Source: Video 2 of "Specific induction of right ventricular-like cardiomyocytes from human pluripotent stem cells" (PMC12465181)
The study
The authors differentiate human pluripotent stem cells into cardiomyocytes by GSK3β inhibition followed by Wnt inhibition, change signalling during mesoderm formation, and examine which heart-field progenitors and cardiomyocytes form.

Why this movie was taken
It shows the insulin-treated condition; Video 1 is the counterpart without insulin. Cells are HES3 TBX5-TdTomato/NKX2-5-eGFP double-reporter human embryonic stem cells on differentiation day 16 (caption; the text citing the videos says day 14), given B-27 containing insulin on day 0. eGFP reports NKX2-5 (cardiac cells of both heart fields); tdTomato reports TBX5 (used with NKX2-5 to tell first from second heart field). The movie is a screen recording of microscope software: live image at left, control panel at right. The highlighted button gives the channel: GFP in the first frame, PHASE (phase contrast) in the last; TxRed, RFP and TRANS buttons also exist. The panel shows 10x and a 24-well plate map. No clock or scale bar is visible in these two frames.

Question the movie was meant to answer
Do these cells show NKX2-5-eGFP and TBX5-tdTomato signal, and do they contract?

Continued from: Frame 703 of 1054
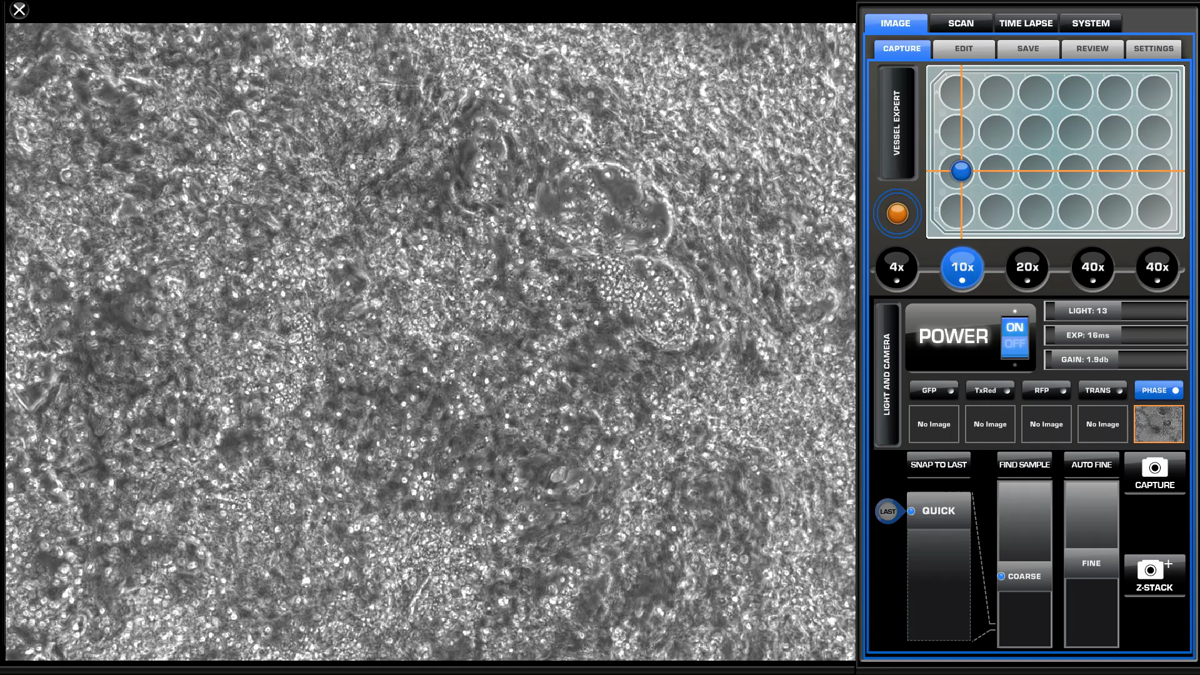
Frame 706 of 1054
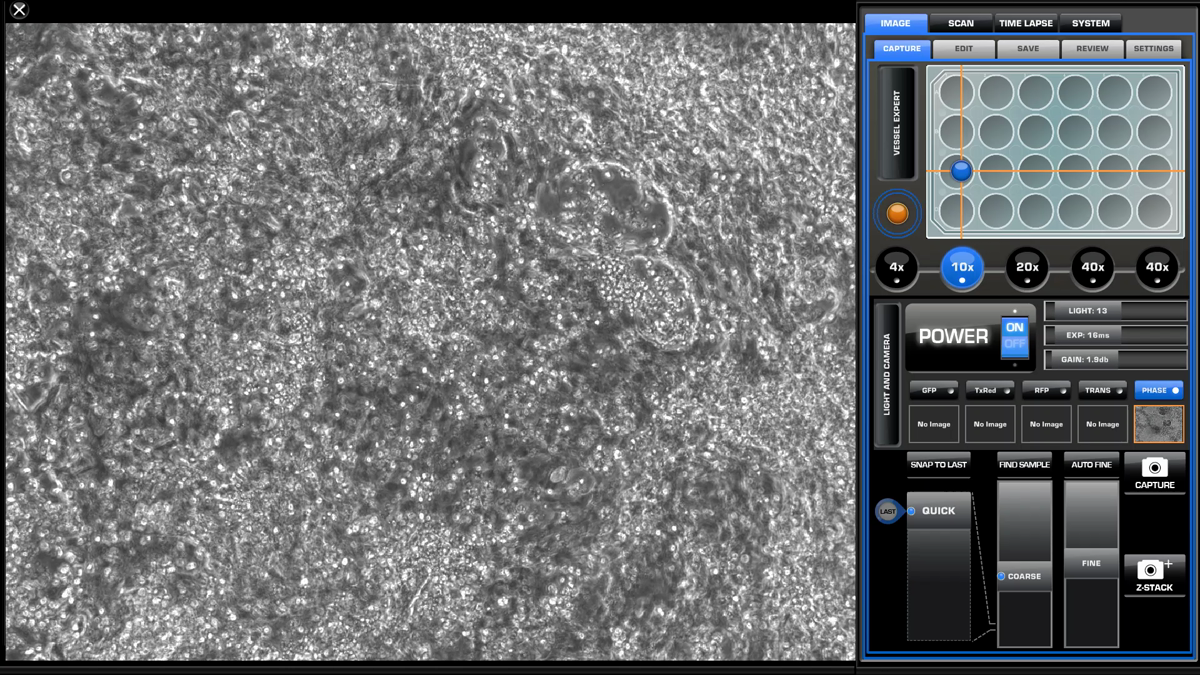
The layer relaxes fastest now. Cells on both flanks and in the middle recoil outward together and lose a large part of their remaining displacement within a few frames. Movement on opposite sides of the sheet runs in opposite directions while the rimmed structure hardly shifts, as expected when many linked cardiomyocytes release an elastic layer at once. This continues the relaxation that had just begun and is not a new pull.

The quick phase fits heart muscle letting go: calcium is pumped back into stores, cross-bridges detach, and stretched neighbours and matrix supply the restoring force. The eGFP view showed the same abrupt recoil after its contraction. Seeing it again through phase contrast, in cells visible whatever they express, makes an artefact of the dim fluorescence image unlikely. Phase contrast still cannot show whether the moving cells express NKX2-5 or TBX5.

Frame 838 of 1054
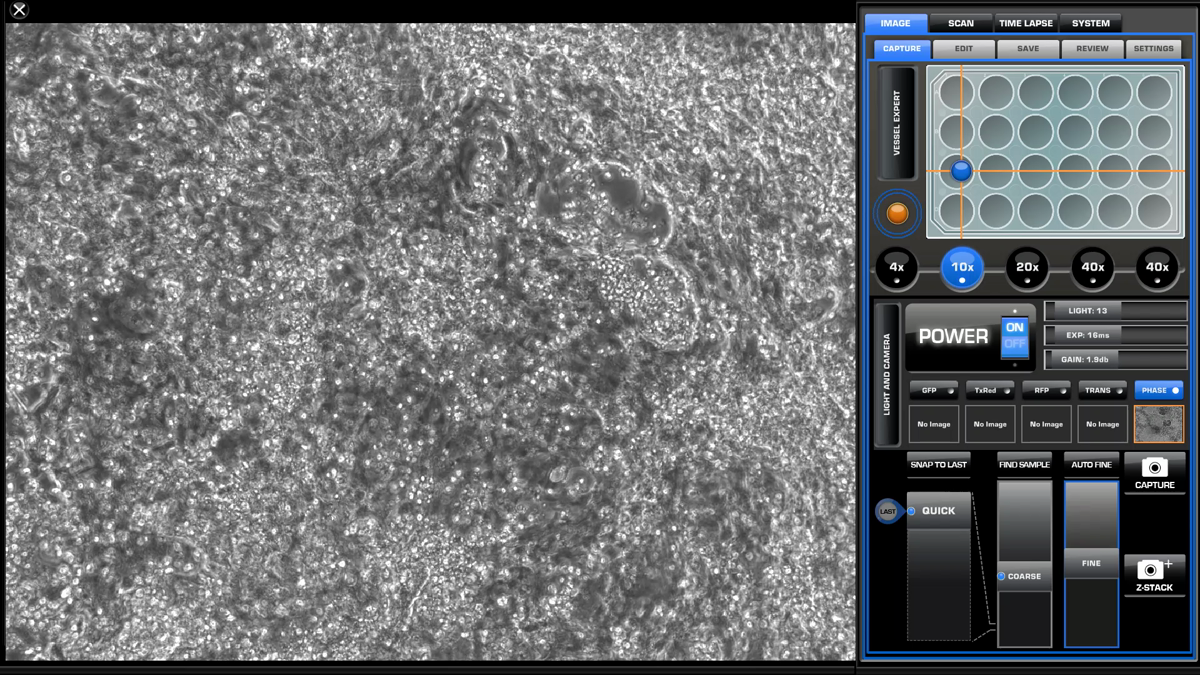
The layer finishes relaxing and then rests. Most of the remaining recoil is over within about ten frames, after which the cells creep the last fraction of a cell's width back to their resting places over more than a hundred frames. No new contraction occurs at any point. A fast release followed by a slow tail is what a viscoelastic sheet does once its muscle lets go: junctions and matrix recoil quickly, then cells and matrix settle. The open arrangement of the compact cells is therefore the resting shape.

The long quiet again points to infrequent beating. In the insulin-free counterpart, phase contrast shows one contraction after another about every 34 frames, so a culture beating at that pace would have contracted several times here.

Late on, a little more cell texture appears inside the rimmed structure, a slow change unlike a beat. Fluid movement or cells shifting under a thin dome could do this. The fine-focus control is highlighted by then, but overall sharpness stays constant.

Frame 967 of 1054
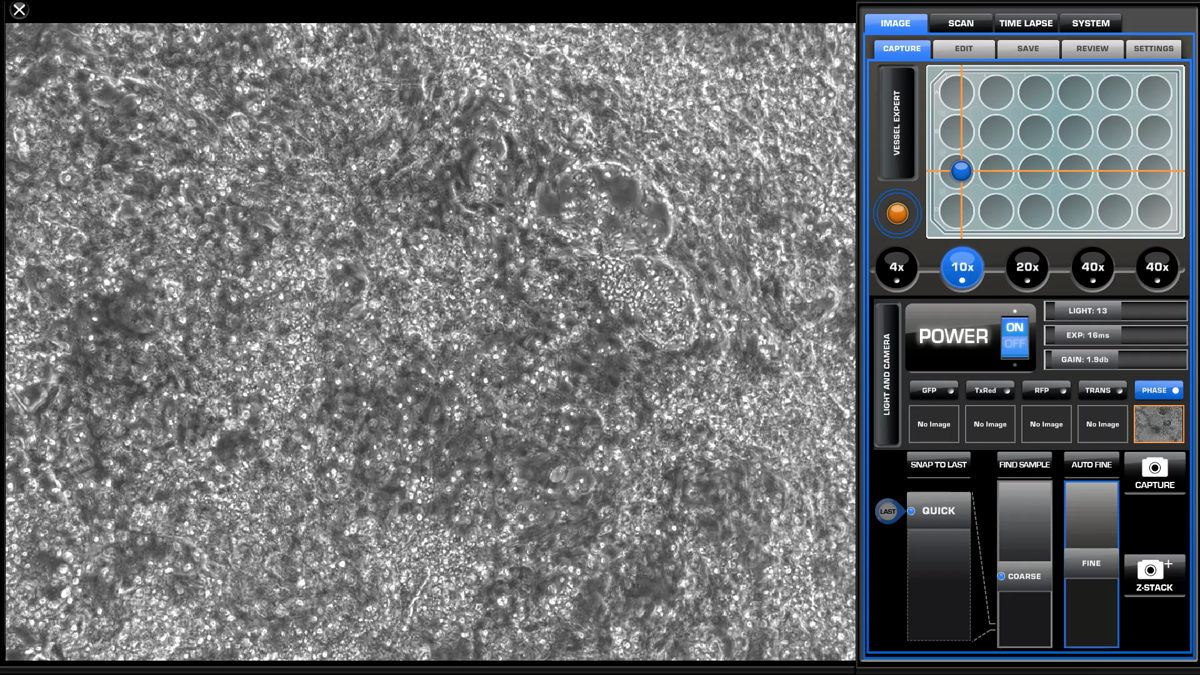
The compact cell layer stays at rest: the middle and both flanks hold their positions throughout, with no contraction, not even a brief one. Together with the preceding stretch, this is one long pause after a full contraction, and it shows that the contractile cells here fire rarely. Few pacemaking cells, immature ion currents or poor conduction between islands could each lengthen the pause; the movie cannot choose between them. A quiet sheet is not a dead one, since the same cells moved strongly before.

Inside the rimmed structure, more cell texture gradually shows along its lower part. The change is slow, does not spring back and is not matched by any change in sharpness elsewhere, so neither a beat nor a refocus of the whole field explains it well. Slow fluid loss or cell movement within a raised dome is possible, but that is a guess.

Infrequent beating with weak reporters would fit poor cardiac differentiation, which insulin may have favoured, although a single culture cannot establish the cause.

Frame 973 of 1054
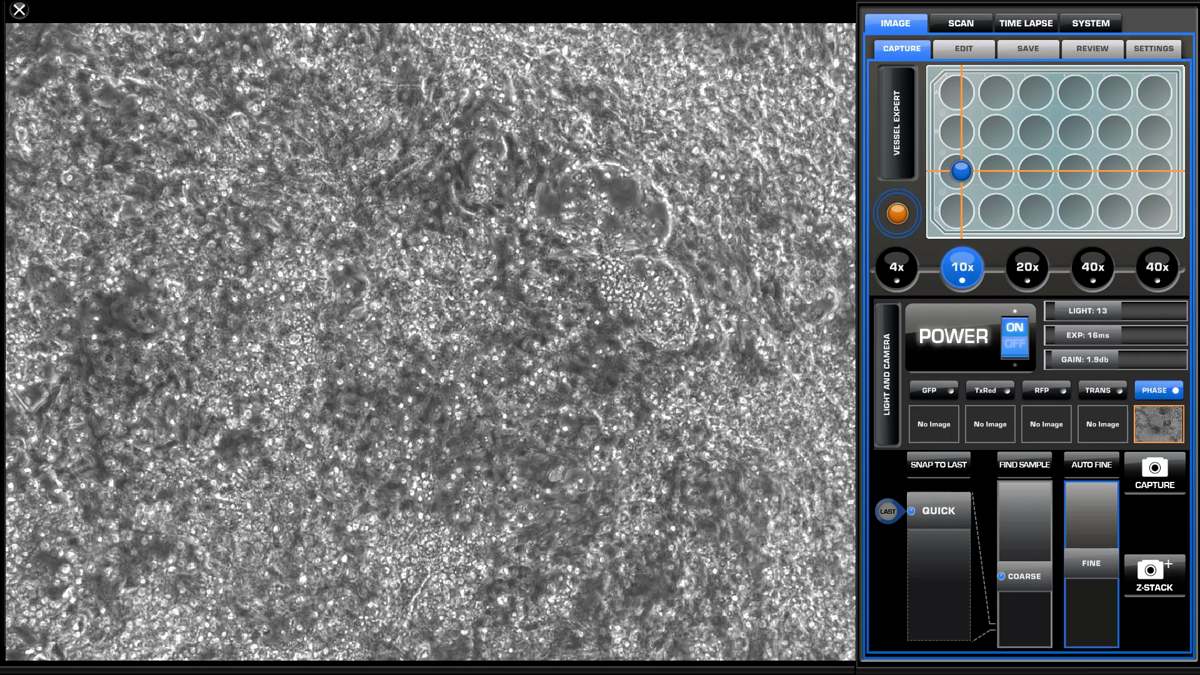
A new contraction begins after the long rest. The smooth patch in the dark area and the gap farther into the sheet change shape as cells on the far side and in the flank beyond the cobbled cells are drawn toward the middle, by about half a rounded cell's width. Nearly all of this happens in one step of the recording, so the onset is fast. The rimmed structure hardly moves, and opposite sides move in opposite directions, which rules out a stage shift or a general refocus.

Cardiomyocytes on both sides probably receive an action potential at nearly the same time, and calcium release shortens their sarcomeres before the layer can yield slowly. The nearly simultaneous start across the field suggests that excitation is conducted between them, although the recording is too coarse to show where it begins. The abrupt start resembles the contraction seen earlier through eGFP, so the culture repeats a similar event after long pauses. Whether the pulling cells express NKX2-5 or TBX5 remains unknown.

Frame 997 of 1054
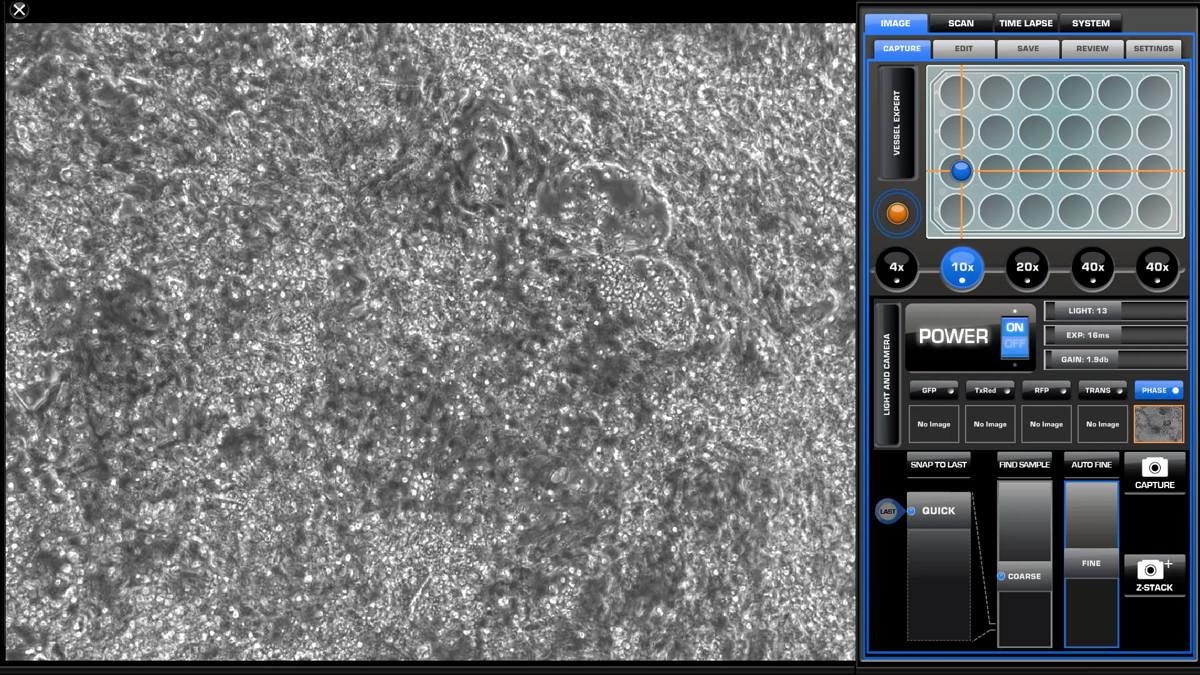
The contraction continues and deepens; the layer has not yet relaxed. Cells on the side of the sheet farthest from the rimmed structure are pulled steadily farther inward, until they are displaced by about a rounded cell's width. The flank beyond the cobbled cells behaves differently: it lets go soon after the onset, rests briefly near its starting position, and is pulled inward again late in the interval, as the middle of the sheet also shifts farther. The change of shape in the smooth patch and gap therefore reflects areas trading tension and not a return to rest.

Two explanations fit. The flank may fire twice while the far side stays contracted, or the far side's stronger, longer pull may stretch the flank until its own cells catch up. Either way, muscle areas are linked mechanically but do not shorten in perfect step, as would happen if conduction between them is slow or patchy. The flank eased and pulled again in a similar order during the eGFP contraction, which makes a chance distortion unlikely.

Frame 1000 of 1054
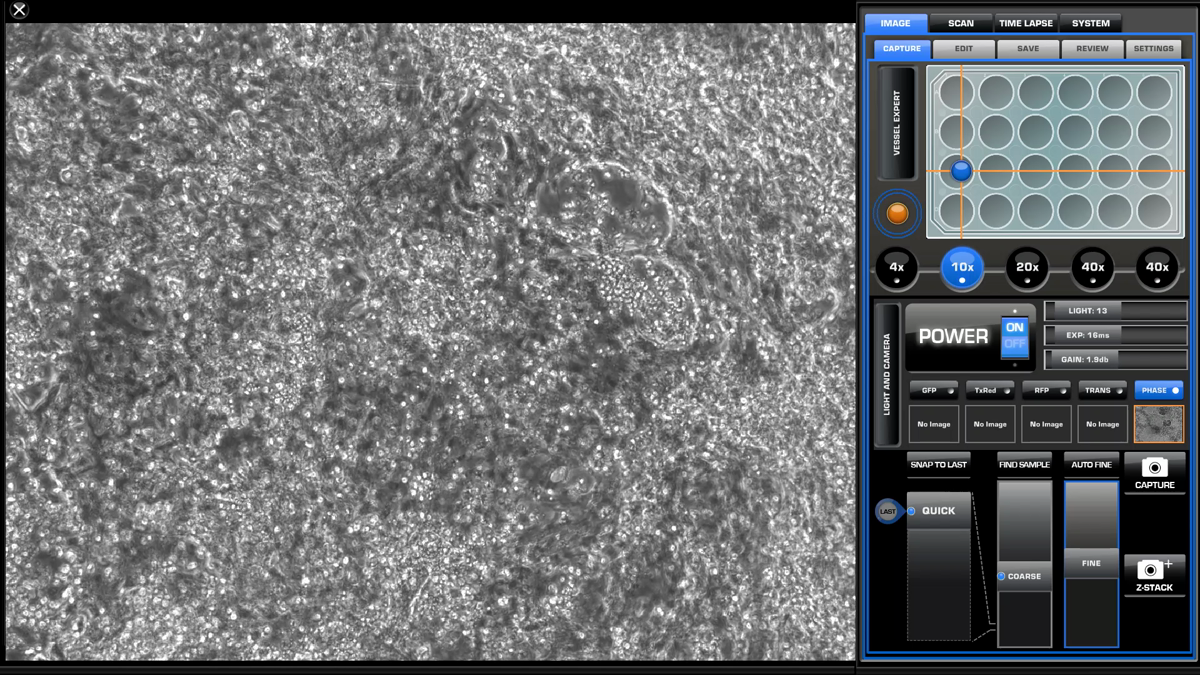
The contraction reaches its overall peak and starts to give way. The middle of the sheet and the flank beyond the cobbled cells complete their second inward pull, while the far side has already begun to ease back. The whole layer then starts to recoil outward. This is the end of the same contraction and not a fresh twitch, because the tissue never returned to rest in between; the patch and gap change shape as tension passes from one area to another.

The order resembles what was seen when phase contrast first came on: the far side releases first, the flank and middle pull hardest last, and then everything lets go together. A repeated sequence suggests a fixed arrangement of muscle areas with different timing, perhaps because excitation takes a slow path between them or because calcium is cleared at different speeds. The rimmed structure stays nearly still throughout, so it is probably not contractile itself.

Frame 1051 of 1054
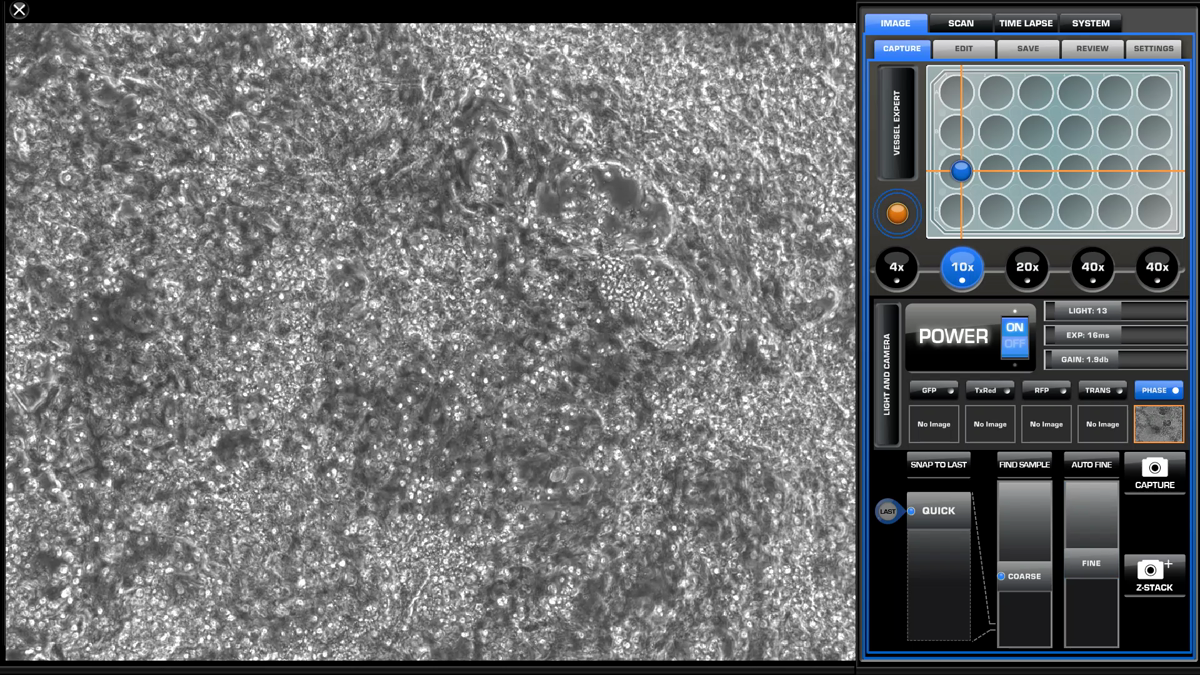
The layer relaxes fully and rests. Cells on both flanks and in the middle recoil outward together, with most of the return complete within about ten frames, and then creep almost all the remaining way to their resting places. The open shape of the smooth patch and gap returns, confirming it as the resting state. No further contraction follows before the recording ends.

From abrupt onset to the end of the fast recoil, this contraction lasted about 35 frames, similar to the one seen through eGFP. The steep recoil comes about 300 frames after the previous one in phase contrast and about 900 after the one in the eGFP view. That is consistent with slow, fairly regular beating, but the dim tdTomato stretch could hide beats, so regularity is not proven. The insulin-free counterpart contracts about every 34 frames.

Overall, this insulin-treated culture shows weak signal in both reporter channels yet contains cardiomyocyte-like contractile tissue that beats rarely. The movie cannot assign the pulling cells to a heart field.

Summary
GSK3β inhibition and then Wnt inhibition steer stem cells through mesoderm toward heart muscle. NKX2-5-eGFP and TBX5-tdTomato report gene activity over hours to days, whereas calcium-driven shortening takes around a second. No clock is visible, so times are frame numbers; the refresh of the 252 ms channel in the counterpart suggests roughly 30 frames per second.

The NKX2-5-eGFP channel shows faint, diffuse patches of steady brightness (from frame 1). The layer carrying them contracts once, at about frames 75-111, then rests. Live TBX5-tdTomato imaging (from about frame 365) shows even weaker signal that broadly follows the eGFP pattern. Live phase contrast (from frame 693) reveals a crowded, mixed layer, so missing cells do not explain the weak reporters.

The phase view opens during a contraction, which relaxes from about 700 to 711. The layer then rests until 971, contracts abruptly by 973, peaks near 999 and recoils by about 1007. Both flanks are drawn toward the middle by up to about a rounded cell's width while the rimmed structure hardly moves, which excludes stage movement and refocusing. The deformation seen through eGFP closely matches the one in phase.

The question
Both channels contain weak signal (frames 1 and 367). At identical settings the insulin-free counterpart is brighter, modestly in eGFP (median grey level about 30 against 22) and more than twofold in tdTomato (about 36 against 15). Without a reporter-negative control, how much of the weak signal is autofluorescence remains unknown.

The cells do contract, but rarely. Three contractions are visible, with fast recoils near frames 107, 706 and 1003. The spacing, about 600 and 300 frames, would fit a beat roughly every 300 frames (about 10 s) if one fell unseen in the dim tdTomato stretch. The counterpart beats about every 34 frames (about 1 s). Weaker reporters and slower beating fit impaired cardiac differentiation, but one field of each culture cannot prove that insulin caused them. Which cells pull, and whether they express NKX2-5 or TBX5, is unknown.

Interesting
First, a rimmed structure adjoins a cobblestone island (frames 693-1051); both lie in a dim part of the eGFP image and move little during contractions. The counterpart contains smooth, rimmed domes that are dark in both reporters. These could be non-cardiac epithelium enclosing fluid. Confidence is moderate. Z-stacks and staining for E-cadherin, SOX17, WT1 and cardiac troponin T would test this.

Second, the flanks contract out of step: the one beyond the cobbled cells pulls, eases and pulls again while the far side stays shortened (frames 973-999), and the eGFP contraction shows a similar sequence. Slow conduction between muscle islands, or a stronger island stretching a weaker one, could explain it. Confidence is low to moderate. A calcium indicator with fast imaging and connexin-43 staining would separate these.

Third, strong movement coexists with weak reporters, and local eGFP level does not predict how far the tissue moves (correlation about 0.1). A few strong muscle areas may drag a largely non-muscle sheet, or contractile cells may express NKX2-5 weakly. Confidence is low. Simultaneous eGFP and motion imaging, followed by staining for troponin T and NKX2-5, would identify the movers.

